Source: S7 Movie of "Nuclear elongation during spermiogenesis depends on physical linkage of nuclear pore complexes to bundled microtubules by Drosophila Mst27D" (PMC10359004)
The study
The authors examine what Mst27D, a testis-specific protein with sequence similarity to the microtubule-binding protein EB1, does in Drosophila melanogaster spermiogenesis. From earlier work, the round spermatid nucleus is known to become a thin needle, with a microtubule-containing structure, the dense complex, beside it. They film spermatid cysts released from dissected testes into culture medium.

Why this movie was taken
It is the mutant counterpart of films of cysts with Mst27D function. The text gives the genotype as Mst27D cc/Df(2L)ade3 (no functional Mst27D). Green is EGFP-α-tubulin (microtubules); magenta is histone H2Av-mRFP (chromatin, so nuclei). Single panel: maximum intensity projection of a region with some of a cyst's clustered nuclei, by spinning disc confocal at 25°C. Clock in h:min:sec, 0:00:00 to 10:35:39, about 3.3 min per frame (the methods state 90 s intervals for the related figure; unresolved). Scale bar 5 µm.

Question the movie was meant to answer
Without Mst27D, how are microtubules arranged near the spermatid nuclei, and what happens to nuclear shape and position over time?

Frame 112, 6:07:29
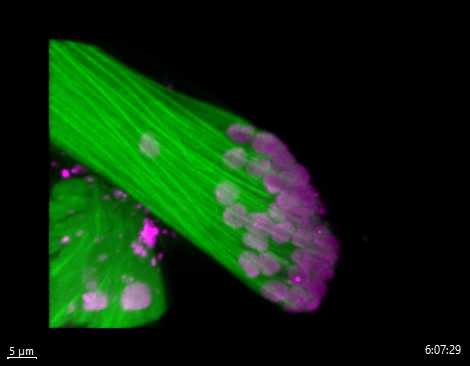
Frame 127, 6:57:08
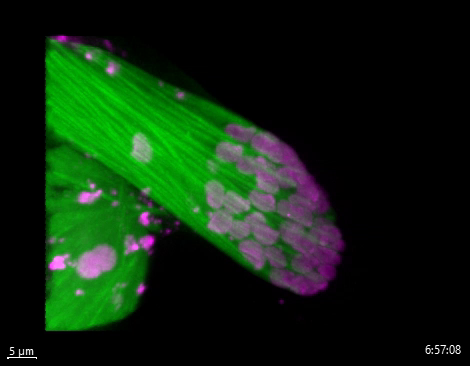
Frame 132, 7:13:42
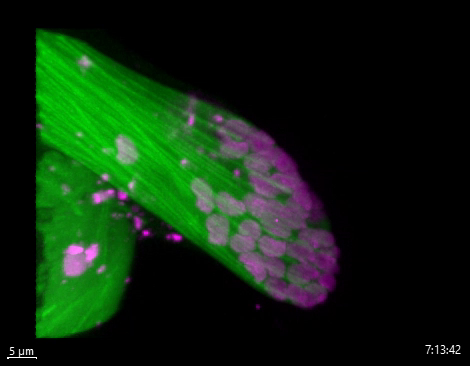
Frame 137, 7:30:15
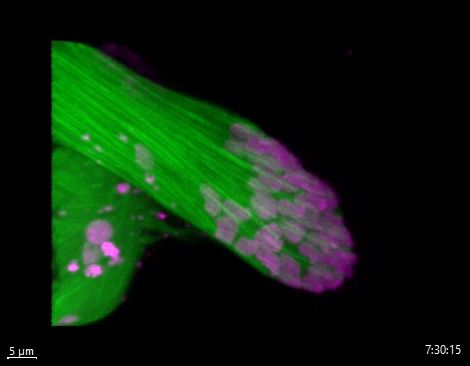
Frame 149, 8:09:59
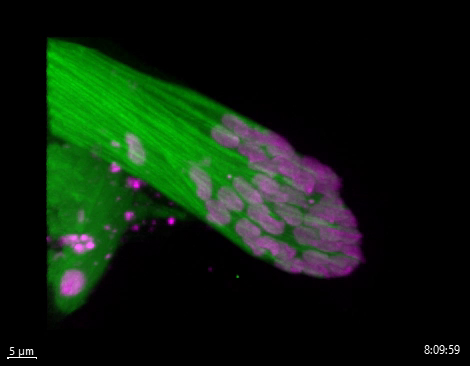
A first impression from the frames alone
Spermatid nuclei elongate about twofold along the tail microtubules with no visible dense-complex cap. Nuclei stay round to mildly oval for over six hours. They become about 1.15 times longer along the bundles than across by 6:57 and about twice by 8:30-8:45, then change little. EGFP-α-tubulin only stripes across them and never gathers on one side. It is established that dense-complex microtubules are thought to help shape the nucleus. A substantial part of elongation may therefore be possible without that bundle, through tail microtubules, crowding, cyst narrowing or forces inside the nucleus. The late plateau could mark where the missing bundle becomes necessary.

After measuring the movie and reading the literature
Mutant sperm nuclei still lengthen without microtubule bundle
In one filmed fly cyst lacking Mst27D, sperm nuclei became roughly 1.5 to 2 times longer than wide although the usual one-sided microtubule bundle was not seen, which the authors already report and discuss as residual elongation.

A fly sperm nucleus normally changes from a sphere to a needle with a thick microtubule bundle, the dense complex, along one side. The first reader noticed that in a cyst without Mst27D the nuclei still become oblong although no such bundle appears.

The direction of that observation holds; its size is less certain. Fitting ellipses from hand-drawn outlines, 1 of 8 nuclei is at least 1.5 times longer than wide at 3:52, 9 of 10 at 8:10 and 10 of 10 at 10:16, with medians of 1.13, 1.81 and 2.17. Refitting the same nuclei from near-circular starts gives 1 of 8, 7 of 10 and 7 of 10, with medians of 1.26, 1.61 and 1.82. At 8:46 this fit gives only 1.50. The nuclei therefore elongate, but 'about twofold' is the upper reading. Brightness is stable and nothing is saturated. No one-sided cap was seen in the inspected frames, whereas both control films examined show bright bundles.

The late plateau is not established: both fits are flat from 8:10 to 8:46 and higher at 10:16, when the cluster is clipped by the field. The paper's later mutant nuclei are long though bent or irregular, so this film cannot mark where the bundle becomes necessary. Nor does a missing cap mean missing perinuclear microtubules: Fig 7E shows a thin tubulin rim around mutant nuclei. Whether it is microtubules or free tubulin is unknown.

The cause is untested. The cluster narrows from about 25 to 16 µm, compatible with squeezing by the cyst, but thinner aligned nuclei would narrow the cluster too. Residual unbundled microtubules, traction along tails and forces within the nucleus remain open. Three-dimensional segmentation, tracking, drug treatment of mutants and electron microscopy are needed and cannot be done from this projection.

The source paper already makes the point. It describes abnormal elongation without prominent bundles, says residual extension is 'still attempted' but not straight and varies between cysts, and proposes contraction waves and individualization as contributors. A reviewer raised the discrepancy and the authors answered it. Its Fig 6E cyst shows limited elongation, so one film should not be generalised. Sas-4 spermatids also show partial shaping, but with a dense complex.

Verdict: ordinary residual elongation, already reported. What is left is a rough time course from one cyst and an untested link to cyst narrowing.

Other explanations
(a) Residual unbundled perinuclear microtubules (about 30%). For: Fig 7E, whose stills show a thin tubulin rim around mutant nuclei at 4:24-7:24, not evident in S7; demecolcine blocks nuclear elongation (S10B). Against: the rim may be free or cytoplasmic tubulin between nuclei; demecolcine was given to cysts not stated to be mutant.
(b) Traction along tail microtubules or axonemes bypassing the nucleus (about 15%). For: long axes mostly follow the bundles. Against: alignment does not show traction.
(c) Forces inside the nucleus (about 15%). For: histone replacement proceeds in mutants. Against: polarised H2Av enrichment is absent; a rough volume estimate shows no consistent fall (21-29 µm3), though it assumes ellipsoids.
(d) Projection overlap or tilted flattened nuclei as the whole effect (about 5%). For: some fits, including one 1.54-1.71 at frame 71, are overlaps or loose outlines. Against: isolated nuclei look long, and Fig 7E shows long nuclei at 7:24.
(e) Residual Mst27D: very unlikely; cc removes the start codon and most of the coding sequence (Fig 6A legend).

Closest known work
PMC10359004 (opened, the source): same finding and same class of explanation; what is left is only a rough aspect-ratio time course and cluster width from one cyst. 
PMC7765066 (opened, passages): about 32% of 89 Sas-4 spermatids without basal bodies show partial nuclear shaping, but with a dense complex present. 
PMC8511327 (opened, passages): testis gamma-tubulin complexes suggested to help nuclear elongation; no bundle-free case in the passages. 
PMC13104979 (preprint, opened, passages): microtubules encircle the wild-type nucleus beyond the manchette; relevant to rival (a), Mst27D mutants not tested in the passages.

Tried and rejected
Watershed: few, badly split nuclei; discarded. Automatic ellipses: fragments and pairs; direction check only. Green-magenta correlation: uninformative. Control S4 by hand-seeded fits: 1.11, 1.27, 1.24 at frames 1, 200, 315 (scale inferred from bar ticks, neutral refit not done); not stage-matched, so no comparison with the mutant is claimed. My earlier 'plateau rejected' is softened to 'not established' after a check. The proportional match between nuclear and cluster narrowing is no longer claimed as a measured result.

